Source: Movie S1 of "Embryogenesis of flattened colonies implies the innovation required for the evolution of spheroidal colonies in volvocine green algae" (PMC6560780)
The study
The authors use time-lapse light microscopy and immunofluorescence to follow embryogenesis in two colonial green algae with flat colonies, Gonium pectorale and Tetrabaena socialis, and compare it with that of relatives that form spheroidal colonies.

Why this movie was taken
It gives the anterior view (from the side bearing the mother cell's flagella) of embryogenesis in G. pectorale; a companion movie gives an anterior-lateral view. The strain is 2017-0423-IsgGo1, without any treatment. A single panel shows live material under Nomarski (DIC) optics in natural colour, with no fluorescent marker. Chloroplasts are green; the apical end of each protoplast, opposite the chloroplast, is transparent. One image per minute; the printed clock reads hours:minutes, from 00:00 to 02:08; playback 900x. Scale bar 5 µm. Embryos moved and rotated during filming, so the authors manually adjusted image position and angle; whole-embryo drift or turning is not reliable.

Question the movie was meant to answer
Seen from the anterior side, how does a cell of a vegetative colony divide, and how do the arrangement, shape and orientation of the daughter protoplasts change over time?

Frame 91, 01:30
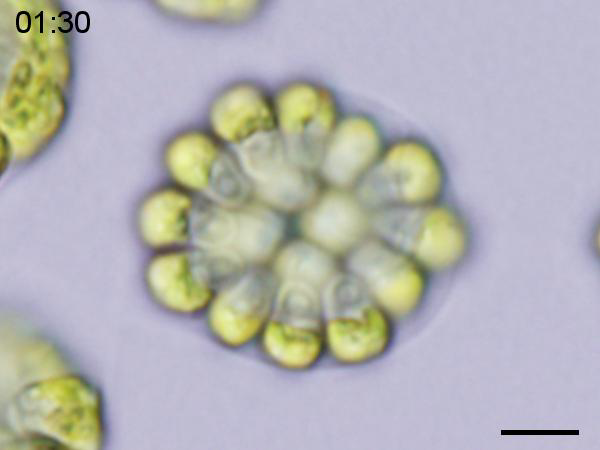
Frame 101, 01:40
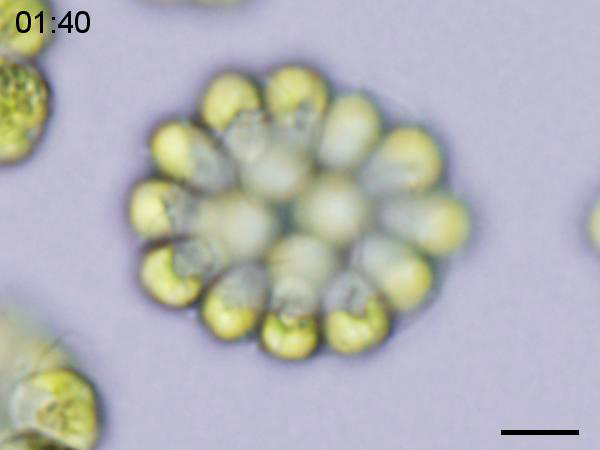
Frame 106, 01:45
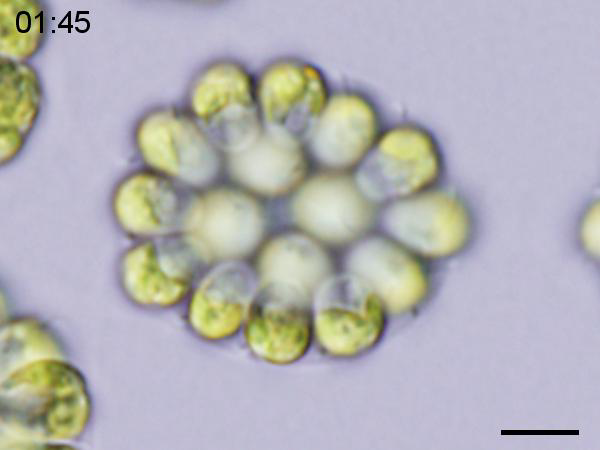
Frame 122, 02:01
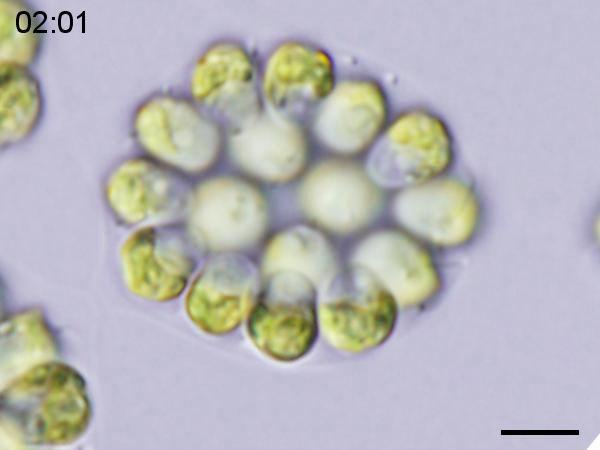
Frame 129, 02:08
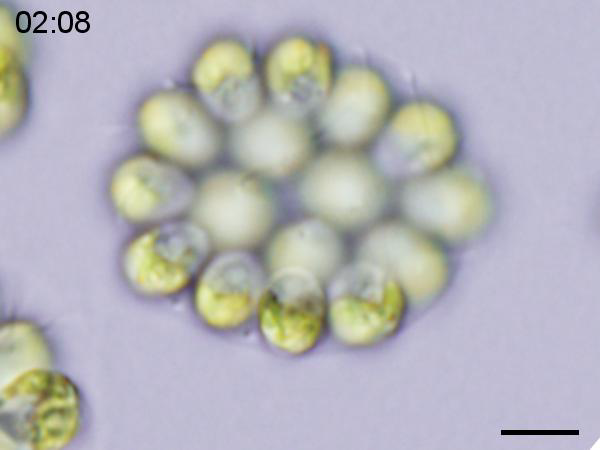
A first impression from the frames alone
Apical ends broaden after cleavage as the cup widens: apical expansion may open the bowl. Seen: outer apices change from narrow wedges at 01:22 to 01:30 to wide clear domes by 01:45, and an inner cell seen apex-on widens from roughly 4 to roughly 5 micrometres over about 15 minutes, while the ring widens over a longer period. Inference: widening of the apical side of a concave sheet would tend to unbend it, a different route from the basal narrowing described during inversion in some spheroidal relatives. Swelling, matrix secretion or moving to a wider optical section could also explain it.

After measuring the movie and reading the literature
Flagellar ends widen as Gonium's bowl opens
After its last division the 16-cell Gonium embryo opens from a bowl while its pear-shaped cells become egg-shaped, as the authors already report; in side view the flagellar end widened clearly more than the other end in two of three cells measured, but nothing shows that this opens the bowl.

When Gonium pectorale finishes its fourth division, 16 protoplasts form a small bowl with their clear, flagella-bearing ends crowded inside. Over the next half hour the bowl opens. The first reader saw these ends broaden and proposed that the broadening opens the bowl.

The deciding tests, perturbation or 3D areas with curvature, cannot be run on these movies, so cause is untested. The one curvature proxy available, the projected angle between two cell axes in the companion movie, shows no net fall while apices widen (29.7, 25.8, then 30.8 degrees).

In the anterior movie the outline grows smoothly, from 293 to 331 to 363 µm2. But the quoted contrast, narrow at 01:30 against wide domes at 01:45, crosses a refocus: sharpness about doubles and inner-cell spacing jumps 4-6 px in one minute. Only one of four inner cells clearly widens early, about 3.7 to 4.4 µm. Outer-cell apices could not be measured there.

The companion movie is better, because front cells lie in profile until the embryo turns near 01:47. I first measured one cell and found nearly equal widening at both ends. Measuring its two neighbours changed that view. Near the apex the three cells widen by 19, 11 and 32%; near the base by 1, 10 and -3%; all shorten. Apical-biased widening is therefore seen in two of three cells in one embryo, with the third ambiguous. Section changes through slow rotation remain possible. Shortening also offsets the wider apices, so that the taper per unit length falls clearly in only one of three. The broadening is thus probably a real part of the pear-to-ovoid change, but it may be the release of crowded tips as the bowl opens.

The paper already gives this biology: acute apical ends becoming ovoid as the concave surface expands, outward inclination, no acute chloroplast ends. Figs 2, 4 and 6 and S5 show it, and S3 quantifies basal-body separation. It does not report the cell widths or propose that apical widening opens the sheet. The nearest other paper opened, on Pleodorina, describes conical apices becoming rounded as inversion begins, with basal tapering, and attributes basal wedging to Gonium from earlier work, which the source and the three cells here do not show.

So the shape change is real and known, partly exaggerated by focus in the main movie; the causal idea is open. Focal series of several embryos from 01:20, with apical and basal areas measured against curvature, would decide it.

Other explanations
1. Apical expansion actively opens the bowl (about 15%). For: apical-biased widening in 2 of 3 S2 cells; the right inner cell in S1 widens before most outline growth. Against: no net fall in projected fan angle; because cells shorten, the taper (basal minus apical width, divided by the distance between the two levels; my arithmetic) goes 0.49 to 0.47, 0.38 to 0.51 and 0.42 to 0.12, falling clearly in only 1 of 3; 3 of 4 inner cells in S1 do not show early widening.
2. Optical section and tilt make the apparent broadening (about 15% as the main cause). For: step at frames 105-106 in S1; slow rotation may also change the section in S2. Against: S2 cells stay in profile without such a step before frame 108.
3. Uniform swelling or matrix secretion (about 5%). For: outline grows. Against: basal width unchanged in 2 of 3 cells, and all 3 shorten.
4. Basal narrowing as in Volvocaceae (under 5%): basal width +1%, +10%, -3%; no pointed chloroplast ends seen.

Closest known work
PMC6560780 (source, opened) is nearest: same shape change, same stage, same movies. Left as new: only the width numbers at two levels in 3 cells, and the untested causal idea.
PMC5062935 (Pleodorina, opened): conical apical ends in the bend region become hemispherical as inversion begins, with basal tapering; it cites earlier reports that Gonium cells wedge with conical basal ends, which the source denies and I did not see in 3 S2 cells.
PMC3324393 (Volvox globator) and PMC5103382 (Astrephomene), passages opened: different routes.
Iida et al. 2013 on Gonium incomplete inversion is cited, was not found in the search and was not read; it could contain the same description.

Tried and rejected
My first conclusion, equal widening at both ends, rested on one S2 cell; withdrawn after measuring three. Automated widths of three S1 outer cells: edges jumped to neighbours. A check widths at 30% length: jumps. S1 mask area after frame 120: erratic; convex area used. S2 after frame 108: embryo turns. Inner-cell spacing across frames 105-106: steps with focus. In a check the axes and loose search windows were set by eye, the same windows for all frames; a few single-frame jumps (e.g. C3 base, frame 88) are handled by medians.

